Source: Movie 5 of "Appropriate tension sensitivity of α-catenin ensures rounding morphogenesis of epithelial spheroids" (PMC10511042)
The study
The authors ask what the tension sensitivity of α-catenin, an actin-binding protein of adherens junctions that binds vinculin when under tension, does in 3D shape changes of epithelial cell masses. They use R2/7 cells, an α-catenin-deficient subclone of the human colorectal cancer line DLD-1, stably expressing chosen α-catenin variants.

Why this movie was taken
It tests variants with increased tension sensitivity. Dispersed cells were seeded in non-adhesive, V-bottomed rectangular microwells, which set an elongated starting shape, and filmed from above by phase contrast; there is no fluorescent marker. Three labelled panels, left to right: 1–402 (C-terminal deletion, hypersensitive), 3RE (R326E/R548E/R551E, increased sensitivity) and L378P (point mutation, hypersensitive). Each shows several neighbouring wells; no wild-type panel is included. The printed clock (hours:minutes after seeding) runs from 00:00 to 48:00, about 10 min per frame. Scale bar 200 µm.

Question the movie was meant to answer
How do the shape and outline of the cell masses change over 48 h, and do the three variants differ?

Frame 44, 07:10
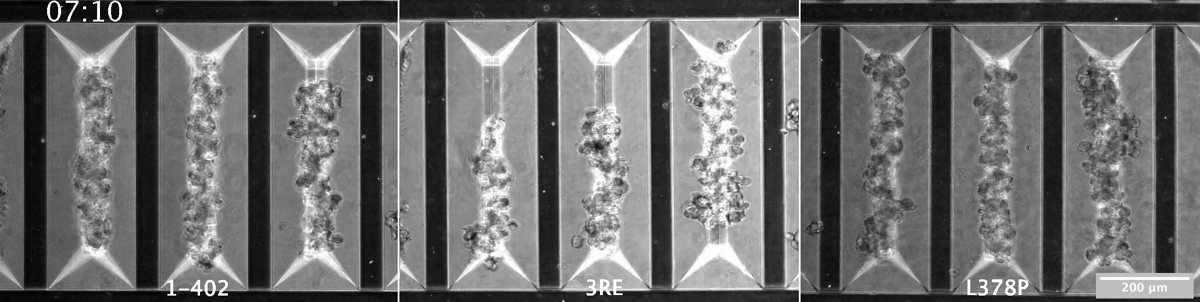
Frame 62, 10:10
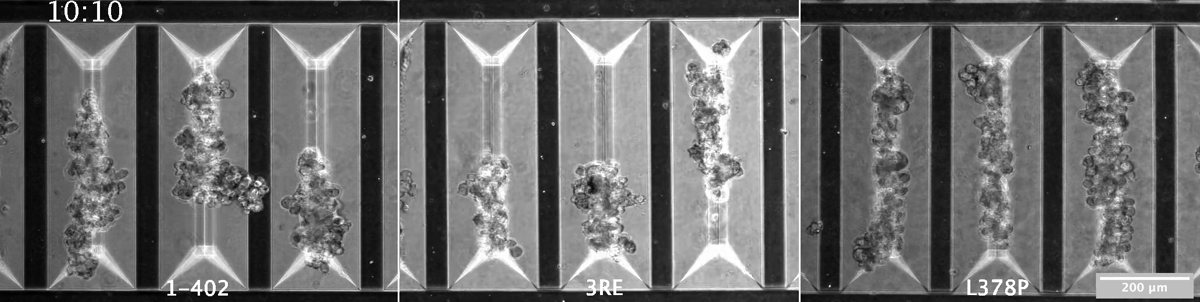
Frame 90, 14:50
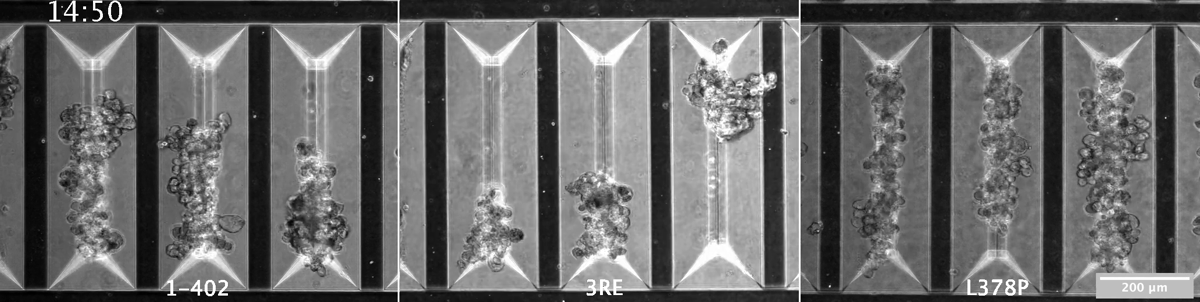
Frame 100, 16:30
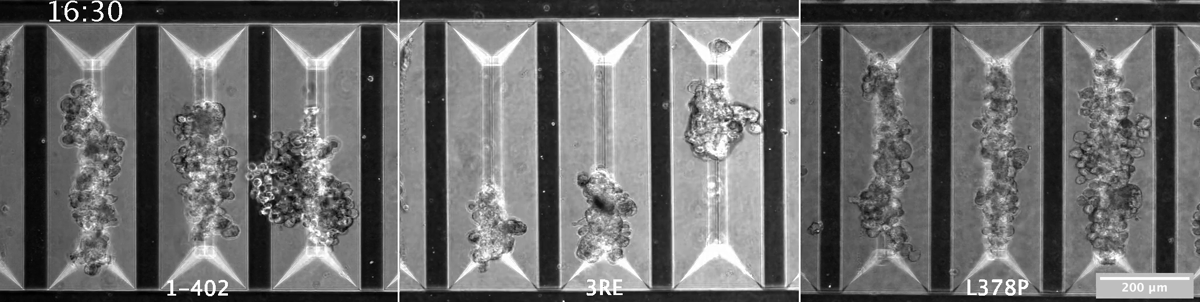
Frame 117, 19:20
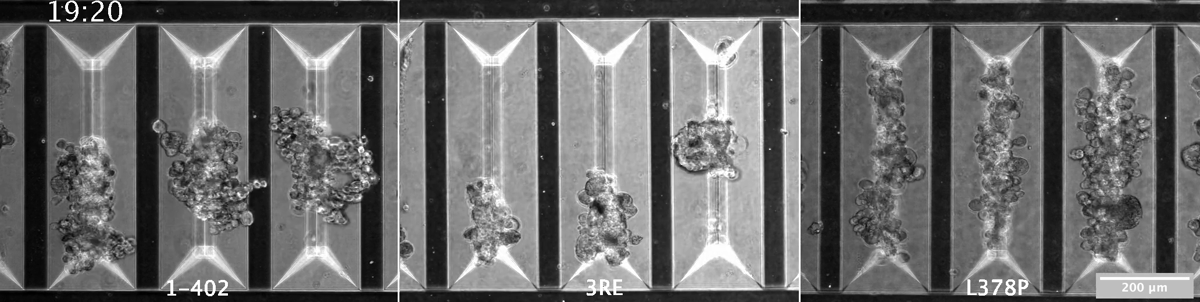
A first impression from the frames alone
Three variants all classed as tension-hypersensitive give three different mechanical outcomes. Seen: 3RE masses shorten to coherent ovals and later gain smooth rims. 1-402 masses shorten, re-extend and wander while staying beaded. L378P masses stay long and knobby for 48 h. Inference: easier opening or vinculin recruitment does not alone set tissue shape. L378P keeps its actin-binding domain yet compacts least, so loss of direct actin binding cannot be the common cause of failure. A graded response, protein level or stability, or a second function of the middle domain could separate the variants.

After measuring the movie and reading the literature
Two α-catenin outcomes more likely than three
In nine wells the three mutant proteins give three looks, but the paper's counts over many wells, and one more recording, make two outcomes likelier: a mild mutant that rounds up late, and two strong mutants that stay unround.

What could not be tested comes first: vinculin was not measured, only three wells per variant are filmed here, and no other untreated elongated-well movie I opened shows L378P more than once. Cause is therefore untested.

The three panels do look different. Along the trough, 3 of 3 3RE masses shorten to means of 143-200 µm after 24 h. 3 of 3 1-402 masses shorten to about 190-210 µm and then swing back, up to the 379 µm cap. 0 of 3 L378P masses shorten. The same score shortens wild-type and DLD-1 masses (3 of 3 each) and leaves the null line long, so it sees both outcomes. It saturates for L378P, and by eye one of those masses retracts at its top and another shows a gap. Only 1 of 3 3RE rims becomes really smooth. Outline texture was judged by eye.

Three looks do not establish three mechanical outcomes. Over 26 to 43 wells the authors find 3RE as round as wild type after a delay, and L378P and 1-402 both near 0.5 on overlapping curves; the text agrees. That makes two outcomes in roundness, and the paper relates them to degree of sensitivity, the graded response the first reader listed as one option. The vinculin grade is not a perfect guide: in round wells 3RE ended elongated, and variants sharing its grade differed.

What is left is the length difference between 1-402 and L378P, which circularity would miss and the paper does not appear to plot. In Movie 11 one untreated L378P mass folds from about 257 to 130 µm and reopens to 175-190 µm, as 1-402 does here. The authors describe such reopening and tie it to poor fusion of folded parts. But it is one mass of one H2B-GFP clone, in a different well material, in a cropped view. Together L378P shortens in 1 of 4 masses against 3 of 3 for 1-402, which is too few to decide.

Protein level is a poor explanation for the full-length variants: L378P is near wild type and 3RE is lowest. The 1-402 band is faint and the blotted batch differs. The reader's point that loss of actin binding cannot be the shared cause of unrounding is sound, since full-length L378P is equally unround; the paper's own pairing already implies it.

Verdict: the observation is confirmed for these nine wells, its main contrast is published, and the third category is more likely variation than a distinct state (about 0.65 to 0.2). Measuring length in the authors' existing wells would settle it.

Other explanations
1. L378P truly shortens less or later than 1-402 (a third state).
For: 0 of 3 against 3 of 3 wells, and length like the null.
Against: 1 of 1 untreated mass in Movie 11 shortens; stills show L378P short under Dynasore at 12 h and in blebbistatin at 24-48 h, but those are drug-treated. It is not simply null: circularity about 0.5 against 0.4, with tight junctions and vinculin gathering reported.
Probability about 0.2.
2. Expression level.
For: 1-402 is faint on the tag blot, and the blotted batch differs from the imaged cells.
Against: L378P is about equal to wild type (0.75 against 0.8), and 3RE, which rounds best, is lowest of those quantified (about 0.57).
Probability about 0.05.
3. Seeding or well loading. L378P starts slightly wider and 3RE narrower, though widths of 1-402 and L378P nearly overlap. About 0.05.
4. Clone effect. Independent clones for Fig. 3 are not described in the passages read. Not testable here; about 0.05.

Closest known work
Nearest: PMC10511042 (opened, the source). Same movie, variants and grading; separates 3RE from the other two and lumps L378P with 1-402. Left as new: only the length difference between 1-402 and L378P in this movie (3 of 3 against 0 of 3), which Movie 11 weakens.
PMC5087688 (opened, passages only): α-catenin with its vinculin-binding domain replaced restores junctions in R2/7 cells and barrier function in zebrafish but impairs convergent extension. Same point that adhesion and shaping are separable; differs in testing loss of vinculin binding, in embryos.
PMC5785519 (opened by keyword, one passage): M319G/R326E opened fragment and vinculin recruitment; no tissue shape.
PMC8729784 (abstract opening only): vinculin-independent junction strengthening by α-catenin conformation, vascular.
PMC6863567 (abstract opening only): Drosophila α-catenin levels and mechanosensory regions in growth.

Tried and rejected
Whole-mask segmentation with a pooled empty-well template: spilled into V ends and trough lines, put 1-402 near 450 µm and mis-scored DLD-1 well 1; rejected for flank texture. Frame-to-frame activity: second check only. Automated outline roughness was not measured, so 'beaded', 'knobby' and 'smooth' rest on my eye and on the authors' hand-traced circularity. Movies 3, 7, 8, 9, 10 and 12 were not opened (limit of five).

